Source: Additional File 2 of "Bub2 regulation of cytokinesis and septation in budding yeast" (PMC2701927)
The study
The authors work with budding yeast (Saccharomyces cerevisiae, W303 background) and ask whether the Bub2/Bfa1 checkpoint pathway, a negative regulator of the GTPase Tem1 at the top of the mitotic exit network, has any influence on the actomyosin ring and on cell division. They compare wild-type cells with deletion and overexpression strains.

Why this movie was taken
It is the bub2Δ example in a live-imaging comparison with wild-type and mad2Δ cells. The cell lacks BUB2 and expresses Myo1-GFP (green; myosin II heavy chain tagged with GFP), which labels a band across the bud neck. Living cells on an agarose pad were viewed by widefield fluorescence with a 100× NA 1.4 objective, with one image per minute and 100 to 200 ms exposures. Single panel, green channel only, 6 frames. The printed clock runs from 00:06:00 to 00:11:00 (hours:minutes:seconds), so the clip is a section of a longer recording. No scale bar is visible in the frames supplied.

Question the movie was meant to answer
In a cell without Bub2, what happens to the size, shape and brightness of the Myo1-GFP signal at the bud neck from minute to minute, and over what time?

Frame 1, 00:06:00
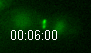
This budding yeast cell has built a myosin II ring at the neck between mother and bud, and the ring still spans the neck as an open hoop. Seen edge-on, Myo1-GFP forms a short bar with two bright ends and a dimmer middle, as expected when the line of sight runs along the ring wall at each edge. One end is brighter, perhaps from slight tilt or uneven myosin. The faint haze on either side probably comes from the mother and bud bodies, as diffuse Myo1-GFP or autofluorescence.

In wild-type yeast, Myo1 gathers at the septin-marked neck early in the cycle, and actin and the formin-dependent machinery join later. After anaphase, Tem1 switches on the mitotic exit network, CDK activity falls, and the ring closes over several minutes while chitin synthase Chs2 lays down the primary septum behind it. Bub2/Bfa1 is the GTPase-activating complex that holds Tem1 off, so this bub2Δ cell lacks that brake. The movie asks whether its ring still closes in an orderly way and at what pace.

A single frame cannot show whether constriction has begun. The separated ends argue that closure is at least far from complete; spindle and septum are not labelled, so mitotic stage is inferred only.

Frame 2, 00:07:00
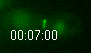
The ring is losing myosin before it has clearly narrowed. Over this minute the bud neck keeps a hoop of nearly the same width, its fitted diameter down by only about 4%, but the Myo1-GFP in it drops by roughly a quarter to two fifths. Both ends dim, the weaker one more, so the hoop looks somewhat more lopsided. The band also becomes thinner along the mother-bud axis, as if the myosin is being trimmed into a tighter ring.

The diffuse signal in the mother has not fallen, so bleaching is an unlikely cause, and a sharper band is not what loss of focus would give. The myosin has probably begun to leave or compact as the ring prepares to close. In wild-type yeast, constriction starts with a slow phase of about four minutes before a faster one (PMC11433125), so little narrowing at this stage would be expected. The uneven ends could reflect one-sided myosin loss, but a slight tilt would look the same. The two ends drawing together would be the decisive sign of closure.

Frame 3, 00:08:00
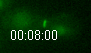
The myosin ring is now closing. Its two bright ends have merged into one continuous streak, and the ring's fitted diameter falls by about a quarter within this minute, with both ends moving inward, as expected if opposite sides of the hoop are drawing together. The absolute size of the step is uncertain because the ring is close to the resolution limit.

The ring also keeps losing myosin: its total Myo1-GFP falls by about another quarter, mostly at the end that was brightest, which now matches the rest. That weakens the earlier idea that myosin was leaving from the weaker side first. In wild-type yeast the neck signal also falls as the ring contracts (PMC8888506), so narrowing and loss together fit constriction. Bleaching is unlikely because the mother's diffuse signal is steady. Defocus would blend the ends, but it would spread the band rather than draw its ends in, although the changed haze in the bud does suggest some movement there. In this bub2Δ cell the ring remains a coherent band across the neck, with no visible break or collapse.

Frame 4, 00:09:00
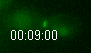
The myosin ring is probably still closing, but more slowly and unevenly. Its fitted diameter falls by only about a tenth over this minute, and nearly all of that comes from one side of the neck: the end that was brightest at the start has faded to a dim tail, while the opposite end stays in place. The balance of myosin along the ring has therefore reversed rather than grown more lopsided.

The total Myo1-GFP hardly changes, down by a tenth or less, and the peak brightness holds, so this minute redistributes the signal more than it removes it. Myosin may be leaving the faded side, or that side may be moving inward faster. Markedly off-centre closure is known in yeast that lack the phosphatase subunit Cdc55 (PMC8888506). A small tilt of the ring could also dim one end, and the band looks slightly broader along the mother-bud axis than a minute ago, so tilt or focus remains a fair alternative. Without Bub2, this ring still stays coherent at the neck.

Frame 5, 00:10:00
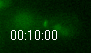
The ring is losing myosin from the neck faster than it is visibly narrowing. Over this minute the Myo1-GFP peak drops by about 30% above its surroundings and the total by a quarter to a half, while the fitted diameter shrinks by less than a tenth, so the main change is in myosin amount. The diffuse signal in the mother body has not faded to match, so bleaching alone is an unlikely cause. The band has again broadened slightly along the mother-bud axis and the bud-side haze has changed shape, so a small focal shift or tilt could contribute.

In wild-type yeast, the Myo1 signal shrinks toward a single dot as the ring contracts before it disappears (PMC8888506). This ring has kept roughly three fifths of its starting width, so it is dimming well before reaching that stage. Disassembly running ahead of closure is the likelier reading. The remaining myosin is now spread fairly evenly along the streak, which weakens my earlier suggestion of sustained one-sided closure. Without Bub2, the myosin still sits as a single compact structure at the neck; neither complete closure nor complete disassembly has been reached.

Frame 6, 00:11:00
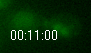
The neck has lost its compact myosin structure. Within this minute the Myo1-GFP streak disappears, leaving at most a faint, broad smudge, while the diffuse signal in the mother persists and the bud-side haze is, if anything, brighter. Such selective loss is not bleaching. A focal shift could contribute, but after the previous minute's decline, final ring disassembly is the likelier explanation.

In wild-type yeast, Myo1 also leaves the neck at the end of constriction. There the APC/C targets the ring scaffold Iqg1; without APC/C activity the ring still disassembles at a normal rate but aggregates of ring proteins stay behind (PMC11433125). Whether released myosin disperses or is degraded here cannot be told from the bud haze.

Without Bub2, this ring went from an open hoop to essentially gone in about five minutes. No small final dot was seen, though one could have fallen between frames. In the study's wild-type recording, the ring narrows to well under half its width and then to a faint dot before vanishing. Neither membrane closure nor septum completion is shown.

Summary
Budding yeast divides by closing an actomyosin ring at the bud neck while a septum is built behind it. In wild-type cells, the mitotic exit network promotes this step and Bub2/Bfa1 restrains its GTPase, Tem1. This cell lacks Bub2, and Myo1-GFP reports only the myosin.

At 00:06 and 00:07 the ring spanned the neck as an open hoop seen edge-on, with two separate ends, but between these times it lost a quarter to two fifths of its myosin signal and thinned along the mother-bud axis. By 00:08 the ends had merged and the ring was about a quarter narrower. At 00:09 it was slightly shorter with similar total signal, and at 00:10 much dimmer but little shorter. By 00:11 the compact structure had gone, leaving at most a faint smudge, while diffuse signal in the cell bodies persisted.

The likeliest reading is ring constriction with myosin loss, ending in disassembly. Bleaching does not explain it, because the mother's diffuse signal was steady. Actin, membrane and septum are not labelled, so completed cytokinesis is inferred, and a small focal shift or tilt may have contributed to the late dimming.

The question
The movie answers this partly. Without Bub2, the Myo1-GFP signal changes from a two-ended bar (00:06 to 00:07) to a single streak about a third shorter (00:09 to 00:10), then disappears (00:11). Brightness falls first and further than length: total signal is roughly halved by 00:09 and down by about two thirds or more by 00:10. Myosin loss is visible over five minutes, from 00:06, and narrowing from 00:07.

The study's wild-type recording shows the same order: the ring thins and dims as narrowing begins, then closes. From a similar apparent width, the wild-type ring took about six minutes to vanish and this one about four. Two rings in Bub2-overexpressing cells took about three. This hints at a quicker end without Bub2, but it is one cell per strain here, or two, at one-minute intervals, and this clip starts after the recording began. Many cells are needed, and no mad2Δ movie was available.

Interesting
First, this ring still had about three fifths of its starting width at 00:10 and was gone at 00:11, with its largest narrowing early (00:07 to 00:08) and no small final dot. The wild-type ring sped up late and passed through a dot. Myosin may be removed before closure finishes, or tilt and sparse sampling may hide the last narrowing. Confidence is low to moderate. Faster z-stacks with integrated Myo1-GFP and a membrane marker, in wild-type and bub2Δ cells, would distinguish these.

Second, the two ends dimmed unequally at 00:07, and the bright core shifted along the streak at 00:09 and 00:10. This could reflect uneven myosin loss or off-centre closure, but tilt explains it as well, and the wild-type ring also had unequal ends, so it need not come from losing Bub2. Confidence is low. Imaging rings face-on, with a septin marker for the neck, would test it.

Third, the bud-side haze is a compact patch inside a larger, fainter bud outline, and it became elongated, with two lobes, at 00:10 and 00:11. It was already as bright at 00:06, before the ring lost myosin, and the wild-type cell has similar patches in mother and bud. A moving vacuole or other autofluorescent organelle is therefore likelier than GFP released from the ring, though its identity is not shown. A vacuole dye and an untagged control strain would help; photoconvertible Myo1 would trace released myosin.

